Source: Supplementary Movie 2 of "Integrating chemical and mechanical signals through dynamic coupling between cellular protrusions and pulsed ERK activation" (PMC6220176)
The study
The authors image live cultured human and mouse cancer cell lines carrying fluorescent reporters, to examine how Ras, PI3K and ERK signalling relate to each other and to cell shape at the subcellular level.

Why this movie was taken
It is part of the basic description of PI3K activity in SKOV3 (human ovarian cancer) cells; no drug or stimulus is mentioned. The cells express PH-AKT-RFP, which binds the lipid PIP3 made by PI3K and is recruited to the membrane when PI3K is active, and Lyn-CFP, a general membrane marker. Imaging is TIRF, which shows only the part of the cell close to the coverslip. Three stacked panels show the same field: top, PH (grey); middle, Lyn (grey); bottom, PH:Lyn, the PH signal normalised to Lyn, in pseudocolour (no colour key is given; dark purple to yellow-white is presumably low to high). One frame every 30 s, 40 frames; printed clock 00:00:00 to 00:19:30 (h:min:s). Scale bar 10 µm.

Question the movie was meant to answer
How is PI3K activity, relative to the membrane marker, distributed over the cell surface near the coverslip, and how do it and the cell outline change over time?

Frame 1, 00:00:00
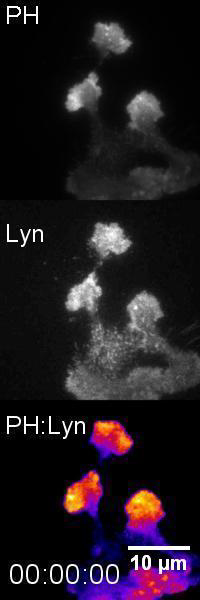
This SKOV3 ovarian cancer cell is holding its PI3K activity in a few discrete protrusions rather than spreading it over its whole ventral surface. In general, PI3K phosphorylates PIP2 to PIP3 on the inner leaflet, PTEN and other phosphatases remove it, and PIP3 helps activate Rac, which drives the branched actin that pushes a lamellipodium forward. PH-AKT-RFP moves from the cytosol to the membrane where PIP3 accumulates (this domain can also bind PI(3,4)P2). Lyn-CFP reports how much membrane lies near the glass, so the ratio separates lipid signalling from closer adhesion or folding.

Three broad, ruffle-edged pads, each roughly 5–7 µm across, sit at the ends of narrow necks. Two arise from the flatter region below, and the outermost joins its neighbour by a thin strand, so all three probably belong to one cell. Lyn marks both pads and flat region, but PH:Lyn is high in the pads, peaks toward their outer parts and falls along the necks. The flat region has two parts separated by a dark gap: a granular zone under the pads with the lowest ratio, and a smoother sheet with one moderate patch that has small hotspots. The smoother sheet could be another part of this cell or a neighbour lying against it; the frame does not settle which. With no stimulus mentioned, the pads' polarity is probably self-organised; a single frame cannot show whether they are advancing. The movie will test whether PI3K activity and the outline change together.

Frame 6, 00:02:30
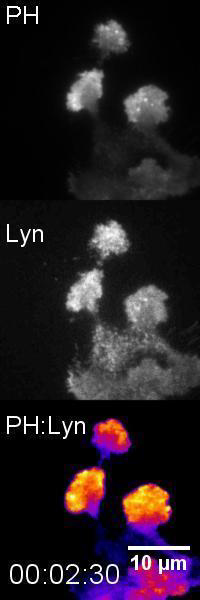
The cell is shifting PI3K activity among its protrusions, and their outlines follow. The pad on the right neck widens from about 5–6 to 7 µm as high PH:Lyn spreads across nearly all of it, leaving only the neck low. The left pad gains a PH:Lyn peak on its upper lobe by 00:00:30. That lobe then broadens, and by 00:02:30 membrane with a high ratio fills the notch between the lobes. Meanwhile the outermost pad pulls in along one flank and its high-ratio zone shrinks, although Lyn stays bright, so it is losing PIP3 relative to membrane rather than simply lifting off the glass.

This coupling fits local PIP3–Rac–actin feedback, with each pad behaving semi-independently, but sampling every 30 s cannot show whether PIP3 or protrusion leads. In the flat region, membrane moves into part of the dark gap at only a moderate ratio, so closer contact with the glass does not by itself require pad-like PI3K activity.

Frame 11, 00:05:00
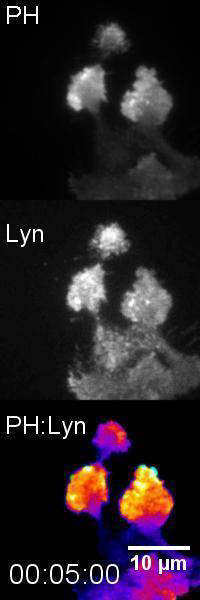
The cell is building a new lobe on the outer edge of the right pad, and PI3K activity concentrates there as it grows. A small bulge at 00:03:00 becomes a narrow point by 00:03:30, creeps on by 00:04:30, and by 00:05:00 has broadened into a lobe about 3 µm beyond the old edge. The images at 00:03:30 and 00:04:00 are the same exposure, so they do not show a pause, and the step at 00:05:00 may cover more than 30 s. The point is at least as high in PH:Lyn as the pad behind it from its first appearance, and lobe and base then rise together. PIP3 and extension therefore build up in step, as expected of PIP3–Rac–actin feedback, without showing which starts; thin, moving edges can also exaggerate a ratio.

The outermost pad keeps losing PIP3 relative to membrane: its high-ratio zone shrinks to a weak remnant on one flank while Lyn dims far less. The left pad grows by nearly a fifth, mostly by moving its upper edge out 0.5–1 µm; it keeps a lasting hotspot on its lower lobe and gains one at the upper shoulder by 00:05:00. These opposite fates could reflect competition for shared signalling components or independent local dynamics. The flat region fills more of its gap, still without pad-like PI3K activity.

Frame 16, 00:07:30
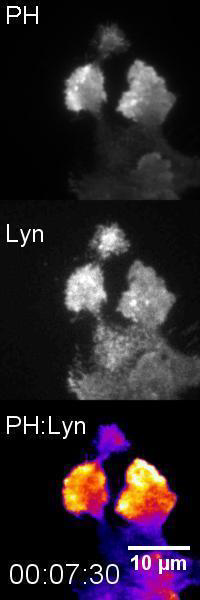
The cell is consolidating the right pad's new lobe into a broader leading edge. Its two knobs merge by about 00:06:00, and by 00:07:00 a continuous rim of high PH:Lyn runs along the tip and outer shoulder, as the neck of the lobe fills in and its tip advances about 1 µm. PH rises in this rim while Lyn stays level, so PIP3 is probably enriched there rather than the membrane simply pressing closer to the glass.

The same pad builds a second hotspot at its corner facing the left pad from about 00:06:30, and that corner sharpens outward. The opposite flank also extends slightly at only a moderate ratio, so modest protrusion need not carry peak PI3K activity.

The outermost pad loses nearly all its high-ratio zone but keeps most of its Lyn-marked footprint: PIP3 loss has not forced prompt detachment. In the flat region, a scalloped PH-enriched lamella expands into the remaining gap, still at a lower ratio than the pads.

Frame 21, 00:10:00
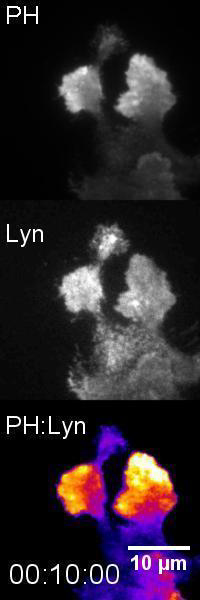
Both surviving pads are becoming more polarised. In the left pad a low-PIP3 band spreads along the flank facing the right pad, while PH:Lyn stays high along the opposite edge. The high side advances about 0.8–1 µm and the low side withdraws by roughly half as much, so the pad shifts sideways with almost no gain in area. Lyn remains bright across it, so the band is not just membrane lifting off the glass. The low side may have less PI3K or more phosphatase activity, and so less Rac-driven actin, but neither is labelled. In the right pad the base near the neck, whose ratio has been falling since the start, is now clearly low, which leaves PIP3 concentrated toward the outer lobe and inward corner.

The right pad strengthens its leading lobe: extreme PH:Lyn spreads from the tip along the outer shoulder. The tip gains about 1 µm, mostly by 00:09:00, then nearly stops while the ratio stays extreme, so high PIP3 alone does not guarantee continued advance at every point. The inward corner extends only slightly as its hotspot eases.

The outermost pad loses its last PIP3 remnant by about 00:09:00. It stays attached over most of its footprint, but its Lyn is dimming and its margin begins to fray around a brighter core. The flat region's PH-enriched lamella hardly changes.

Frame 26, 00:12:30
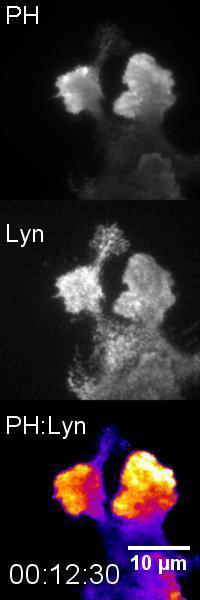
The cell is now withdrawing its PIP3-poor outermost protrusion. Its Lyn-marked sheet, already dimming and fraying, breaks up into a fan of fine threads, and the remaining membrane gathers into a bright strand leading to the neck, while PH:Lyn stays low. The threads still reach about as far out as the old pad, so they are probably retraction fibres held by residual adhesions. PH fell early and steeply, whereas Lyn faded slowly and collapsed only now, so PIP3 loss ran ahead of membrane loss although the two overlapped. The order fits loss of Rac-driven actin support, but does not prove it. The flat region's low-ratio outer margin, away from the right pad, also becomes more thread-like.

The PIP3-rich pads keep their contact. The left pad advances about 0.7 µm on its high-ratio side, with a fine spike there by 00:12:00, while its inner flank stays low. The right pad's inward corner moves out about 0.5 µm and becomes blunt; its hotspot peaks near 00:12:00, then eases. The leading lobe changes direction rather than stopping: its tip gains only a few tenths of a micrometre, but its outer shoulder advances about 0.5–1 µm along the stretch where PH:Lyn is extreme. High PIP3 marks a broad edge, of which only part moves at a time.

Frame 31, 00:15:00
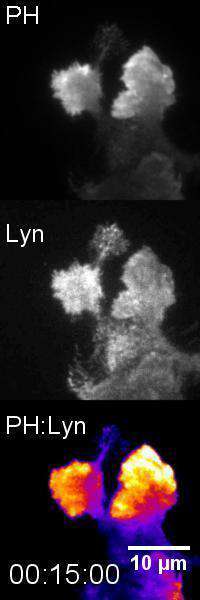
The right pad's leading lobe has resumed advancing at its tip. The tip barely moves until 00:13:30, is about 0.9 µm further out by 00:14:00, then holds and narrows into a blunt point by 00:15:00. The images at 00:14:00 and 00:14:30 are the same exposure, so this burst is timed only to within about a minute. PH:Lyn was already extreme behind this edge, so the PIP3-rich region looks ready to protrude, but another step, perhaps actin assembly or new adhesion, probably sets the timing. The new rim is dim in both PH and Lyn, so its ratio is less reliable. The inward corner extends slightly too, keeping its hotspot.

The left pad keeps its polarity and grows by about 15%: its PIP3-rich side moves out about 0.7 µm and the spike merges into the broader edge by 00:14:00, although its PH:Lyn does not rise. Its low-PIP3 flank hardly moves.

The outermost fan persists as PIP3-poor threads, consistent with residual adhesion. In the flat region a smoother, broader lamellar margin emerges while its PH:Lyn falls, so contact there is kept without pad-like PI3K activity.

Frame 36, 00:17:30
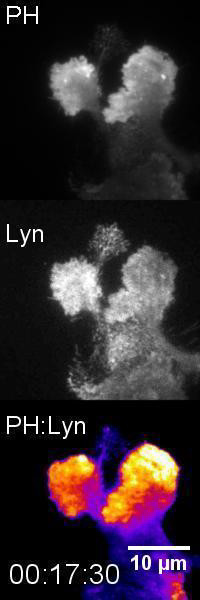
The cell is expanding both PIP3-rich pads, and the right one crosses the gap between them. The right pad's inward corner advances about 1 µm, mainly by 00:17:00, and becomes knobbly as it reaches the left pad's PIP3-poor base. In this projection, touching edges do not show whether the membranes fuse. PH:Lyn there is high but below the lobe's extreme level, so advance does not track the absolute ratio.

The leading lobe broadens instead of lengthening: its outer-shoulder notch fills by 00:15:30, then the shoulder rounds outward by 1 µm or more in all while the tip stays put. PIP3 may set where the edge can protrude, with local actin and adhesion deciding which stretch moves.

The left pad grows by about a sixth as its upper and outer edge moves out 1–1.5 µm. This advance starts by 00:15:30, before a strong hotspot appears at the upper shoulder from 00:16:30, and along most of the moving edge PH:Lyn is level or falling, so here protrusion runs on sustained rather than rising PIP3. Its inner flank stays low. The outermost threads persist without PIP3 recovery, while the flat region's PIP3-poor side margin thins further into threads, suggesting local retraction.

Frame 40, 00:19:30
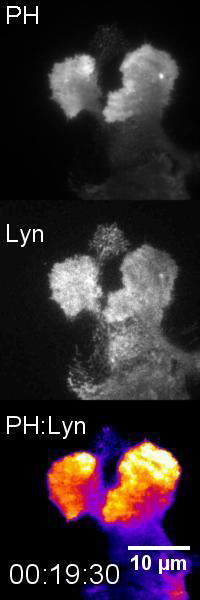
The left pad is extending at the two ends of its PIP3-rich side. The upper-shoulder hotspot is present but fluctuates until 00:18:30, with the edge beside it almost still; over the last minute the hotspot enlarges sharply as that edge advances roughly 0.8–1 µm. The PH:Lyn rise and the advance therefore coincide within the 30 s sampling, which fits mutual PIP3–Rac–actin feedback but does not show PIP3 leading. The lower lobe sharpens outward in the last frame with no comparable ratio rise, so local actin or adhesion probably also matters. The inner flank stays low and nearly still.

In the right pad, extreme PH:Lyn persists along the lobe, while its tip and outer shoulder advance only a few tenths of a micrometre. The inward corner has nearly stopped despite a persistent hotspot, perhaps constrained by its neighbour.

The flat region's PH-enriched lamella ends with little more than half its starting ratio while Lyn persists, the result of a slow PIP3 decline rather than a sudden loss. The outermost fan remains PIP3-poor, and its connecting strand keeps fading slowly, consistent with thinning or lifting from the glass.

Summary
This SKOV3 cell concentrates PI3K activity in a few adherent protrusions while the rest of its ventral membrane stays low. In general, PIP3 promotes Rac-driven branched actin, and feedback can sustain such patches; here PH-AKT-RFP relative to Lyn-CFP reports only the lipid. At 00:00:00 three pads, probably of one cell, have high PH:Lyn. Their fates then diverge. The right pad grows almost fourfold in area, builds a PIP3-rich outer lobe from 00:03:00, advances it first at the tip and then along the outer shoulder, and pushes an inward corner to the left pad's base by 00:17:00, while its own base loses PIP3. The left pad nearly triples: it polarises by 00:10:00, its PIP3-rich side advancing and its PIP3-poor flank withdrawing slightly, and expands most from 00:15:00 without a rise in its average ratio. The outermost pad loses PIP3 between about 00:02:30 and 00:09:00, fraying as it does, and is reduced by 00:12:30 to threads that persist to the end. The flat region fills its gap at only moderate PH:Lyn, which declines slowly from about 00:10:00; part of it may be a neighbouring cell. Overall, PI3K activity and growth become concentrated in two pads.

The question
PI3K activity relative to Lyn is patchy and polarised: high across the pads, strongest toward their advancing margins, and low in necks, retracting threads and most of the flat region (00:00:00, 00:10:00, 00:19:30). Patches persist for minutes but strengthen, shift and disappear. The outline broadly follows: PIP3-rich pads expand, and the pad that loses PIP3 thins and retracts (00:05:00 to 00:15:00). The movie answers the distribution clearly for this cell's ventral surface and the co-variation with shape only partly. High PIP3 edges sometimes pause, some edges advance at moderate or level ratios, and where ratio and edge rise together they do so within the same interval. One unperturbed cell, sampled every 30 s with five time points that repeat the preceding exposure, cannot establish cause or reveal the dorsal membrane.

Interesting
First, the outermost pad's PH falls well ahead of its Lyn: the last PIP3 is gone by about 00:09:00, minutes before the sheet becomes threads, although slow fading and fraying overlap the loss. PIP3 loss may withdraw actin support while residual adhesions hold retraction fibres. Another movie of the same study supports this direction: when the PI3K inhibitor ZSTK474 is added to SKOV3 cells, PH-AKT signal drops and some margins later fray into fibres. Whether the same happens locally, in one pad, would need local inhibition with actin and paxillin markers.

Second, the right lobe's tip nearly stops from about 00:09:00 to 00:13:30 despite extreme PH:Lyn, while its outer shoulder keeps advancing; the tip then moves out about 0.9 µm within a minute or so. PIP3 may permit protrusion along a broad edge while actin or adhesion decides which stretch moves and when. In PC-3 cells, PI3K inhibitors block the start of Rac-driven lamellipodial extension but barely affect ruffling [PMC4029798], so the two can be separated. I am fairly confident of the tip's pause, but not its cause; faster imaging with Rac and actin reporters, plus optogenetic PI3K activation, would help.

Third, one pad loses PIP3 as the others grow, which could reflect competition for shared components or membrane, or simply coincidence. Confidence is low with three pads in one cell. Locally activating or inhibiting PI3K in one pad and measuring the others, across many cells, would distinguish these.

